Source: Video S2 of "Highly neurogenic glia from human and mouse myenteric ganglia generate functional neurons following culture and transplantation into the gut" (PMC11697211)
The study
The authors isolate intact fragments of myenteric ganglia (nerve cell clusters in the gut muscle wall) from mouse and human intestine, culture the cells, and compare them with the single-cell suspensions usually used as a source for cell therapy.

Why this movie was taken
It tests cultured cells for neuronal properties. Cells from myenteric ganglia of BAF53b-Cre; GCaMP5-tdTomato mice were grown on fibronectin for 10 days. Neurons carry the calcium sensor GCaMP5 (brighter when calcium rises) and tdTomato. The movie is a single panel, apparently showing the calcium signal in a blue-based colour scale; the exact scale is not stated. Acetylcholine (ACh, final concentration 100 µM) is puffed into the medium; an "ACh" label is printed in the last frame. The printed clock runs from 0 to 240 s; the bar above it grows with time and appears to be a progress bar. No spatial scale is printed. Unsure: a similar movie of human cells loaded with Fluo-4 exists; file order and the single ACh label favour the mouse one.

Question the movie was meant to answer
Does the calcium signal in these cells change during the recording, and if so when, in which cells and for how long?

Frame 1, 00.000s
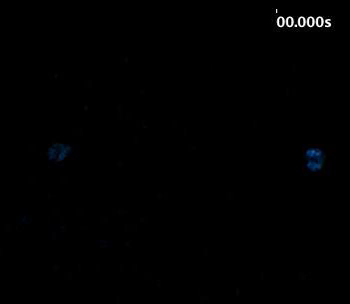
These are enteric neurons from mouse myenteric ganglia, the nerve clusters that control gut muscle, after ten days in culture. BAF53b is a neuron-specific chromatin-remodelling subunit, so Cre under its control should confine GCaMP5 to neurons; any glia, progenitors or muscle-lineage cells would be present but dark.

A resting neuron keeps cytosolic calcium near 100 nM by pumping it out or into the endoplasmic reticulum. In enteric neurons generally, acetylcholine opens nicotinic channels, depolarizing the cell so that voltage-gated channels admit calcium, and muscarinic receptors can add slower release from internal stores. The puff therefore asks whether the cultured neurons still have working receptors, excitability and calcium clearance.

At clock zero the culture appears to be at rest. Only two cell bodies, far apart, stand out, both dimly; the faint specks elsewhere look like noise, not further somata. The two visible neurons may simply hold more GCaMP5 or slightly higher resting calcium; a single frame cannot separate these. The brighter one has a dark centre, perhaps a nucleus that excludes the sensor, or a gap between two touching cells. No neurites are detectable, though thin processes with low calcium could be present and too dim to see. More neurons may be hidden the same way.

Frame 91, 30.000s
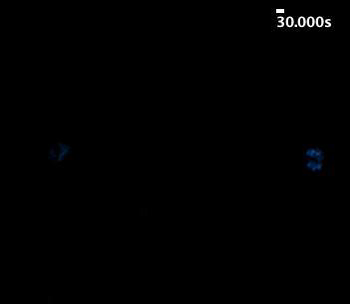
The neurons stay electrically quiet as far as GCaMP5 can show for these 30 seconds: neither visible cell body produces a calcium rise, and no new cell lights up. A burst of action potentials would typically give GCaMP a jump within a second or so and a decay over seconds, and nothing like that appears. Either the neurons are not firing or they fire too sparsely to detect; no ACh label has appeared yet, so this is probably baseline.

Both neurons fade together, mostly after about 10 s. The brighter one loses roughly a fifth of its displayed signal and the dimmer one roughly two fifths, but the absolute loss is similar, so the dimmer cell looks worse partly because it lies near the display cutoff. Two distant cells sinking in parallel could be calcium settling across the whole culture after handling, but bleaching or focus drift would look the same.

The brighter neuron's dark middle persists, so it is a real feature, still either a nucleus or a boundary between two cells.

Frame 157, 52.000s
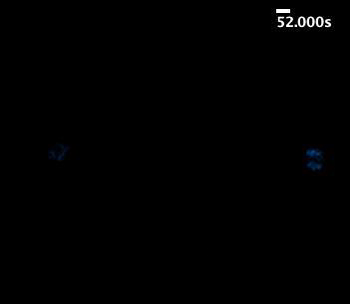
Both neurons remain free of calcium transients for a further 22 seconds, and no additional cell appears. With still no ACh label, this probably extends the baseline to 52 s. A response seen later would therefore be harder to dismiss as ongoing spontaneous firing, although sparse single spikes could still escape detection.

The baseline is not flat, however. The brighter neuron loses about another sixth of its GCaMP5 signal and the dimmer one about a quarter, both more slowly than before 30 s. A decline that slows in two distant cells fits resting calcium settling as extrusion catches up with leak, or bleaching of part of the sensor; the movie cannot separate them. The dimmer cell's frame-to-frame changes are flicker near the display floor on top of this trend. Its signal sometimes forms a patchy ring around a darker centre, which would fit sensor in the cytoplasm around a nucleus, but the ring is too faint and unstable to be sure.

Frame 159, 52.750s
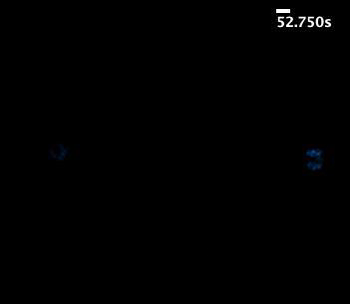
Neither neuron responds in this three-quarter-second step: the brighter soma keeps essentially the same GCaMP5 signal, the dimmer one stays at the display floor, and no other cell appears. An action-potential burst or a fast nicotinic response could begin to lift GCaMP within this time, so the lack of any rise suggests that neither cell has started a large calcium entry yet. The interval is too short to say anything about slower, muscarinic release from stores.

In the brighter neuron, a faint band of signal joins the two bright parts along one side of the dark middle. That slightly favours one cell with sensor-filled cytoplasm curving around a nucleus over two touching cells, but the link is close to the noise and two cells in contact remain possible. The dimmer soma's change from patchy ring to partial arc is no larger than its usual flicker.

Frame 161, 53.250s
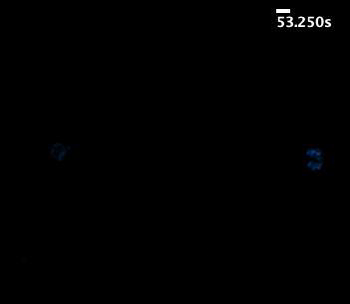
The neurons remain at rest over this half second: neither visible soma starts a calcium rise, and no other cell can be identified. A very faint patch away from both neurons is no stronger than background noise and does not look like the sensor signal, so it is not evidence of a third neuron. Calcium entry through nicotinic or voltage-gated channels should lift GCaMP5 well above this within about a second.

The dimmer neuron's signal now fills more of its previously dark centre, without clear overall brightening. That is within this cell's usual flicker near the display floor, so it says little about whether the dark centre is a nucleus. The brighter neuron is essentially unchanged. No ACh label is shown, so this still belongs to the baseline.

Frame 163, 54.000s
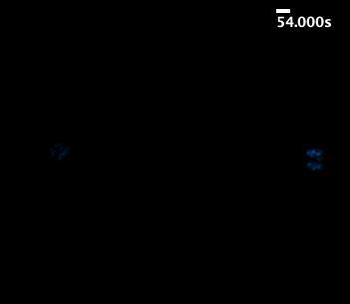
The culture is still at rest: neither visible neuron raises its calcium over this three-quarter second, and no additional cell is recruited. A real calcium entry should have kept brightening, or at least lingered, because clearance from a soma and GCaMP5's own decay usually outlast this interval. A single weak spike near the display floor cannot be fully excluded.

The dimmer neuron is back to a broken, patchy signal, which confirms that its fuller centre half a second ago was flicker. The brighter neuron holds steady in both halves. The faint bridge along one side of its dark middle remains but is weak, so one cell around a nucleus and two touching cells both stay possible. With no ACh label shown, nothing here indicates that acetylcholine has acted yet.

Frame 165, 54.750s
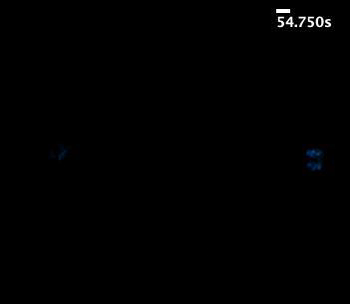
The neurons are still at rest: over this three-quarter second neither visible soma raises its calcium, and no other cell lights up.

The dimmer neuron shrinks from a broken patch to a short streak. A soma cannot change shape that fast, and calcium clearance would be expected to dim the cytoplasm more evenly, so this is most likely a signal at the display floor of which only the strongest part survives.

The brighter neuron keeps both halves at nearly the same level, consistent with resting leak and extrusion now close to balance. The link across its dark middle is not clear here, so the earlier slight preference for one cell around a nucleus gains no support.

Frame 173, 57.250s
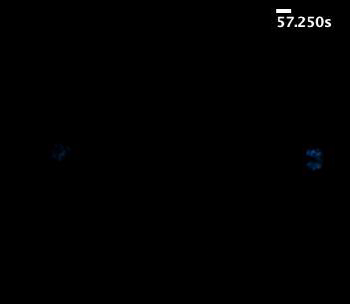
The neurons remain at rest for these 2.5 seconds. That is long enough for a burst of firing or nicotinic calcium entry to lift GCaMP5 clearly, yet neither soma shows a sustained rise and no other cell lights up. A slow muscarinic release from stores could still be building below detection, but with no ACh label there is no sign that the transmitter has arrived.

The dimmer neuron's signal spreads from a streak back into a faint, rounded patch without getting clearly brighter. This supports the view that the streak was only the part of a resting soma that cleared the display floor.

In the brighter neuron, the link between the two halves is visible again on the same side of the dark middle as before. Its return in the same place suggests real sensor-filled cytoplasm, modestly favouring one cell curving around an off-centre nucleus, though two cells pressed together at one edge could look the same.

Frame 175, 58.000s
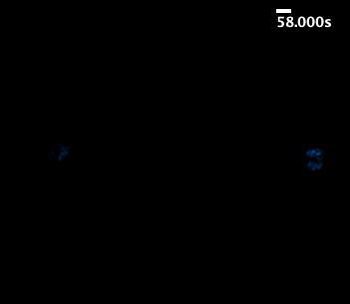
The neurons stay at rest over this three-quarter second: neither soma produces a calcium rise that stands out from its flicker, no other cell lights up, and no ACh label is shown.

The dimmer neuron's signal is now concentrated along one side of the soma, where it looks marginally stronger, while the opposite side has sunk to the display floor. Calcium entering locally at one edge could start this way, but it would normally spread through so small a cell body within about a second. The same side also held the strongest signal in the previous frame, so that part may simply contain more sensor-filled cytoplasm. Only continued brightening or spread would make this an onset.

The brighter neuron keeps both halves steady, with the faint link again on the same side of the dark middle. That slightly strengthens the case for one cell around an off-centre nucleus, without excluding two touching cells.

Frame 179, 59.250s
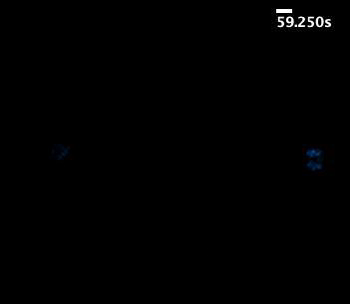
The neurons remain at rest through this 1.25 s: neither soma gains calcium, no other cell is recruited, and no ACh label is shown.

The dimmer neuron settles the question left open at 58 s. Its one-sided signal spreads over more of the soma and then weakens overall, with no net gain. Calcium entering at one edge could also spread and dilute, but a real entry should have raised the whole soma's GCaMP5 above its earlier level, and it did not. Resting flicker at the display floor explains this better. The same side is still slightly stronger, probably because it holds more sensor-filled cytoplasm.

The brighter neuron's halves stay steady, and brightening the frame shows them joined on the same side as before, which again modestly favours one cell around an off-centre nucleus. The same brightening reveals no further somata or neurites, so any other neurons have their resting signal below the display cutoff.

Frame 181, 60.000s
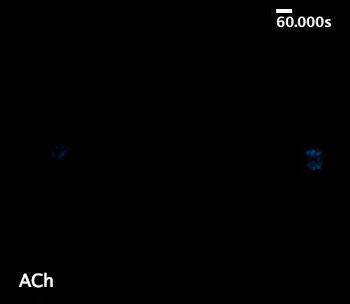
Acetylcholine is now marked as applied: the ACh label appears between 59.25 and 60 s, but neither visible neuron has clearly responded yet. This supports the earlier reading of the first minute as baseline, in which neither neuron showed a clear calcium transient.

A delay would be expected. Nicotinic channels open within milliseconds of binding, but transmitter puffed into the medium must first mix and diffuse to each cell, and GCaMP5 then needs a fraction of a second to report calcium entry. Muscarinic release from stores would be slower still. The label may also mark only the nominal time of the puff, so this frame cannot distinguish transmitter that has not arrived from cells that do not respond.

The dimmer neuron remains patchy and slightly weaker, within its usual flicker. The brighter neuron's two halves look marginally stronger, but too slightly to call an onset, and no other cell has lit up.

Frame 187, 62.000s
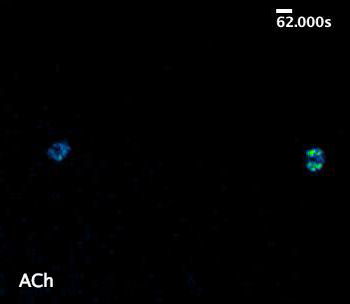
Both neurons are now raising their calcium, about a second after the ACh label appeared. At 60.75 s they are still at baseline. By 61.25 s GCaMP5 is up in both somata, and by 62 s it is much stronger in each. The brighter neuron rises slightly ahead, its signal more than tripling by 62 s while the dimmer one is a step behind, perhaps because transmitter reached them at different times or their receptors differ.

Two distant cells starting within the same half second points to a shared stimulus rather than chance firing. The fast rise fits nicotinic depolarization opening voltage-gated calcium channels; in mouse cholinergic myenteric neurons a nicotinic agonist usually brings calcium to its peak within 5 s (PMC8365335). Muscarinic store release could contribute, and a mechanical effect of the puff also remains possible.

A faint haze appears too, mainly on the dimmer neuron's side of the culture, perhaps out-of-focus neurites or cells or a general background rise, though far smaller than the rise in the somata.

The dimmer neuron now shows a ring around a dark centre, supporting the nucleus interpretation. The brighter one's two halves are more fully joined, favouring a single cell.

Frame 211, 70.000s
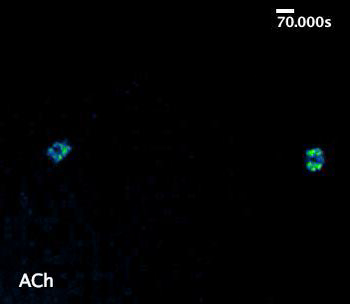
Both neurons have moved from a fast calcium rise to a plateau. The dimmer one climbs most between 62 and 63.25 s, then holds its GCaMP5 level to 70 s, while the brighter one peaks near 65 s and slips by only about 4%. GCaMP5 normally decays within a second or two once calcium falls, so sensor lag alone cannot explain this: calcium must still be entering or leaving stores about as fast as it is cleared. Acetylcholine remaining in the medium could sustain repetitive firing or muscarinic release, though nicotinic receptors generally desensitize within seconds at such doses. Sensor saturation could hide further changes. A purely mechanical effect of the puff now seems less likely, but is not excluded.

The dimmer neuron's dark centre stays put throughout, supporting a nucleus that excludes the sensor. No third soma responds. The haze on that neuron's side keeps building while the somata are on their plateau, more than tripling since 62 s. It has no neurite-like lines or cell outlines, so it may be calcium rising in out-of-focus cells and processes, or background crossing the display cutoff.

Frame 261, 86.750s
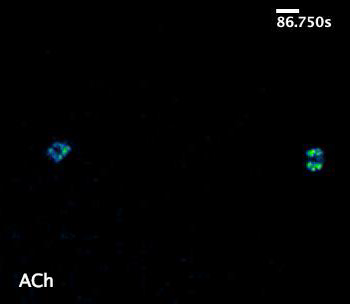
Both neurons still hold calcium well above baseline about 25 s after the first rise, but the plateau is sagging slowly. Each soma keeps more than four fifths of its GCaMP5 rise, with no second peak or abrupt drop. Clearance is therefore only slightly ahead of entry or store release. Receptor desensitization, acetylcholinesterase activity or dilution could be weakening the drive, while residual muscarinic signalling or firing probably sustains the rest; some bleaching could add to the decline. A single burst between the sampled frames could be missed.

The haze near the dimmer neuron peaks at about 72 s, several seconds after the brighter soma, then falls to about a quarter by 86.75 s, much faster than the somata. It could be calcium falling in out-of-focus neurites or cells, but a background signal sinking through the display cutoff would also seem to vanish early.

In the brighter neuron, the link across one side of the dark middle recedes while the other side stays faintly joined. This fits thinner cytoplasm around a nucleus dropping below detection first, though two touching cells remain possible. No third soma responds.

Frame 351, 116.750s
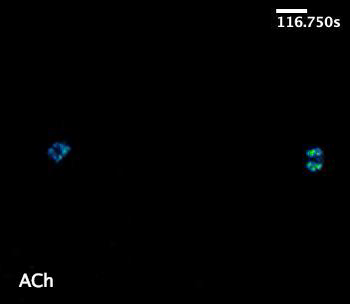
Both neurons are slowly clearing their calcium load but remain well above their resting level about 55 s after the rise began. GCaMP5 falls gradually with no second peak, and the two cells recover in step: each keeps roughly two thirds to three quarters of its rise. The dimmer soma looks more faded only because it started lower, losing its strongest patches by about 112–117 s. Matched recovery in distant cells suggests either similar clearance under the same waning bath stimulus or a shared imaging loss.

A decay this slow is unlikely to be the sensor's own lag. In other neurons, mitochondria take up calcium during a large load and release it over tens of seconds, prolonging the tail. That could add to residual receptor signalling here. Bleaching may contribute too, since both cells were already fading before the puff.

The last haze near the dimmer neuron disappears, leaving its origin unresolved. The dark centre of that neuron persists and stands out more as the centre dims faster than the surrounding cytoplasm, still fitting a nucleus, and no third soma responds.

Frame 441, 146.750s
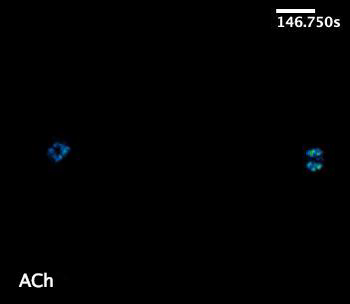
Both neurons are still slowly recovering from the acetylcholine response, and about 85 s after the rise began neither has returned to rest. GCaMP5 falls fairly steadily to about 130 s in both somata and then much more slowly, leaving roughly half to two thirds of the rise by 146.75 s. The dimmer soma keeps a complete ring where baseline showed broken patches. With no second peak, there is no sign of a new large calcium entry.

The shared slowing suggests that clearance is now nearly matched by a small remaining calcium supply, perhaps weak muscarinic signalling, store-operated entry through the plasma membrane or mitochondrial release. Because two distant cells slow at the same time, a change in the bath or in focus or illumination is also possible.

The link across the brighter neuron's dark middle keeps dimming relative to the two halves, and the dimmer neuron's dark centre deepens, so the central regions fall faster than the surrounding cytoplasm. Thin cytoplasm over a nucleus could do this, as could a small focus change; one cell or two touching cells stays unresolved. No third soma responds.

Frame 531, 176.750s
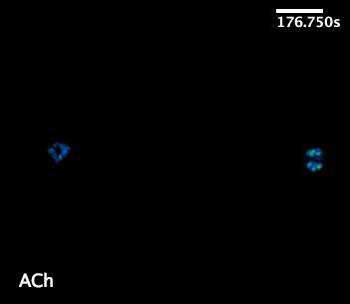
Both neurons keep recovering slowly, and about 115 s after the rise began each still holds roughly half of its GCaMP5 rise. Over these 30 seconds both somata lose similar amounts, somewhat more than a tenth of what remained above baseline, with no second peak. The dimmer soma still shows an almost complete ring, where baseline gave broken patches.

Such a shallow, still falling tail means that clearance only just exceeds supply. Mitochondria unloading a finite store, weak muscarinic signalling or store-operated entry could each produce it. No washout is indicated, so some acetylcholine may remain, depending on how fast cholinesterase breaks it down. A lasting focus shift from the puff could leave a steady offset but would not by itself give the continued decline, to which slight bleaching may add.

The dimmer neuron's dark centre stays fixed, as expected of a nucleus. No third soma responds.

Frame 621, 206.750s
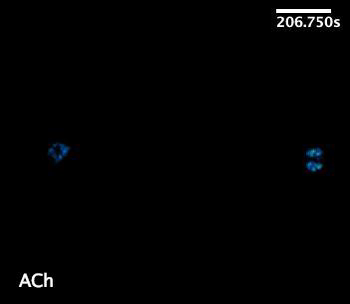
Both neurons continue a very slow recovery, and about 145 s after the rise began neither has returned to rest. GCaMP5 drops by a similar amount in the two somata: the brighter one's strongest spots are weaker by 206.75 s, and the dimmer one keeps a nearly complete ring around its fixed dark centre. Each still holds somewhere between a third and a half of its rise. There is no second peak, so neither neuron shows a new large calcium entry.

Clearance therefore still exceeds supply by a small margin. The tail fits a finite store emptying slowly, such as mitochondria, but weak muscarinic signalling or store-operated entry could do the same, and slight bleaching may contribute to the decline.

The faint link across the brighter neuron's dark middle is now close to its level before the puff, although both halves remain clearly raised. Calcium or focus has thus changed unevenly across the cell, leaving one cell or two unresolved. No third soma responds.

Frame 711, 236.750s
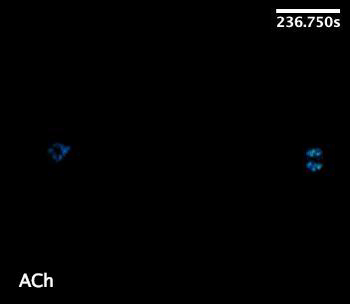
Both neurons stay in the slow tail of the acetylcholine response, about 175 s after it began, and the decline is flattening out. GCaMP5 falls only slightly more in each soma, and the dimmer one's ring is patchier by 236.75 s while its dark centre stays fixed. Neither shows a second rise, so any remaining acetylcholine drives no new large calcium entry detectable here.

The flattening is not at the resting level: both halves of the brighter neuron are still about twice as strong as just before the puff, and the dimmer soma is raised by more. Only the link across the brighter neuron's dark middle has returned to its pre-puff level. The outer cytoplasm may be clearing more slowly than the centre, or the focus may have shifted; one cell or two remains unresolved.

Over nearly the whole recording, the two visible neurons respond once, within about a second or so of the label, then plateau and recover incompletely over minutes. This supports working acetylcholine responsiveness, though without a vehicle puff or receptor blockers in this recording a mechanical contribution and the receptor type stay open. No third soma responds.

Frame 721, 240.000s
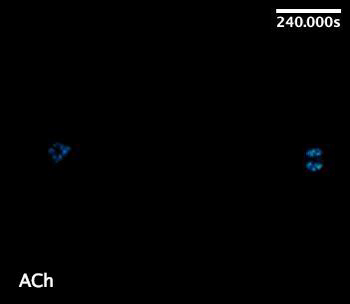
Neither neuron changes its calcium beyond flicker in these last 3.25 seconds, so the slow tail of the acetylcholine response continues to the end of the recording. The dimmer soma's GCaMP5 ring fills in slightly and turns patchy again with no net trend.

That soma still keeps most of a ring around its dark centre, where baseline showed only broken patches, and the brighter neuron's two halves are still about twice as strong as just before the puff. If focus has held, calcium has stayed raised in both cells for about 179 s, so the movie gives only a minimum duration. A small steady calcium supply balanced by clearance would fit this, but a focus offset would leave the same raised signal. The dimmer soma's side facing the other neuron keeps a tapered corner, possibly the base of a neurite, though no process extends from it. No third soma responds, and cells below the display floor remain untested.

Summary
Neurons keep resting calcium low by balancing leak against extrusion. Acetylcholine can raise it through nicotinic depolarization and voltage-gated entry, or through muscarinic store release. Here, two GCaMP5-expressing somata show no clear transient from 0 to 60 s, although both fade slowly in parallel. The ACh label appears between 59.25 and 60 s. Both somata are still at baseline at 60.75 s, begin rising by 61.25 s, and reach a high plateau by about 63–64 s, the brighter one slightly ahead. The brighter neuron peaks near 65 s and the dimmer one holds to about 75 s. Both then decline together, faster until about 130 s and more slowly afterwards, flattening only in the last 20 to 30 s.

At 240 s both somata remain above their level just before the puff and above their level at 0 s. If focus held, clearance remained incomplete. Continuing entry, lingering receptor signalling or mitochondrial release could explain that, but the movie cannot separate them.

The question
Yes, calcium signal changes: both visible somata rise together between 60.75 and 61.25 s, about a second after the ACh label. The quiet frames at 54 and 60 s, the rise by 62 s and the elevated signal at 116.75 s show this clearly. Duration is only partly answered: the plateau lasts about 10 s, half-recovery takes roughly one and a half to two and a half minutes depending on how the display scale is read, and between a third and a half of the rise is left at 240 s, a minimum of about 179 s. No third soma clearly responds, but dark cells cannot be counted as non-responders. The speed fits nicotinic activation, which in mouse cholinergic myenteric neurons usually peaks within 5 s (PMC8365335). Without a vehicle puff or receptor blockers here, the receptor is unproven and a mechanical contribution is not excluded. In another movie of the paper, a cell given ACh with tetrodotoxin rises less and later than a control cell; that hints that firing contributes, but it compares one prominent cell each, of different starting brightness, and the cells may be human.

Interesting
Slow, incomplete recovery: both somata keep a raised signal long after the peak, at similar fractions of their rise. In the paper's electrical-stimulation movie, cells also take tens of seconds to recover after each train, so a slow tail may not require lingering acetylcholine. Limited extrusion or mitochondrial release could then be common to both. Washout, atropine, hexamethonium and calcium-free medium would help, with tdTomato as a focus control.

Uneven recovery within the cells: the link across the brighter neuron's middle returns to its pre-puff level while its halves stay about twice as strong, and the dimmer neuron's dark centre deepens relative to its ring. Uniform clearance or bleaching does not easily explain this; slower clearance in the outer cytoplasm or a small focus change could. One cell around a nucleus or two touching cells both remain possible; a nuclear stain, membrane stain and z-stack would decide.

Haze: a structureless glow on the dimmer neuron's side builds after acetylcholine, peaks near 72 s and is gone by about 115 s. A similar haze follows electrical stimulation in the other movie, so added fluid is not needed to explain it. Out-of-focus responding cells or processes are plausible; a display cutoff would shorten their apparent response. Unthresholded images would test this.

Early fade: both somata lose signal before the puff, the brighter one about a third of it. The cells in the electrical-stimulation movie fade similarly before stimulation, which favours bleaching or settling under illumination over an event in one neuron. A longer baseline with tdTomato correction and varied illumination would test this.

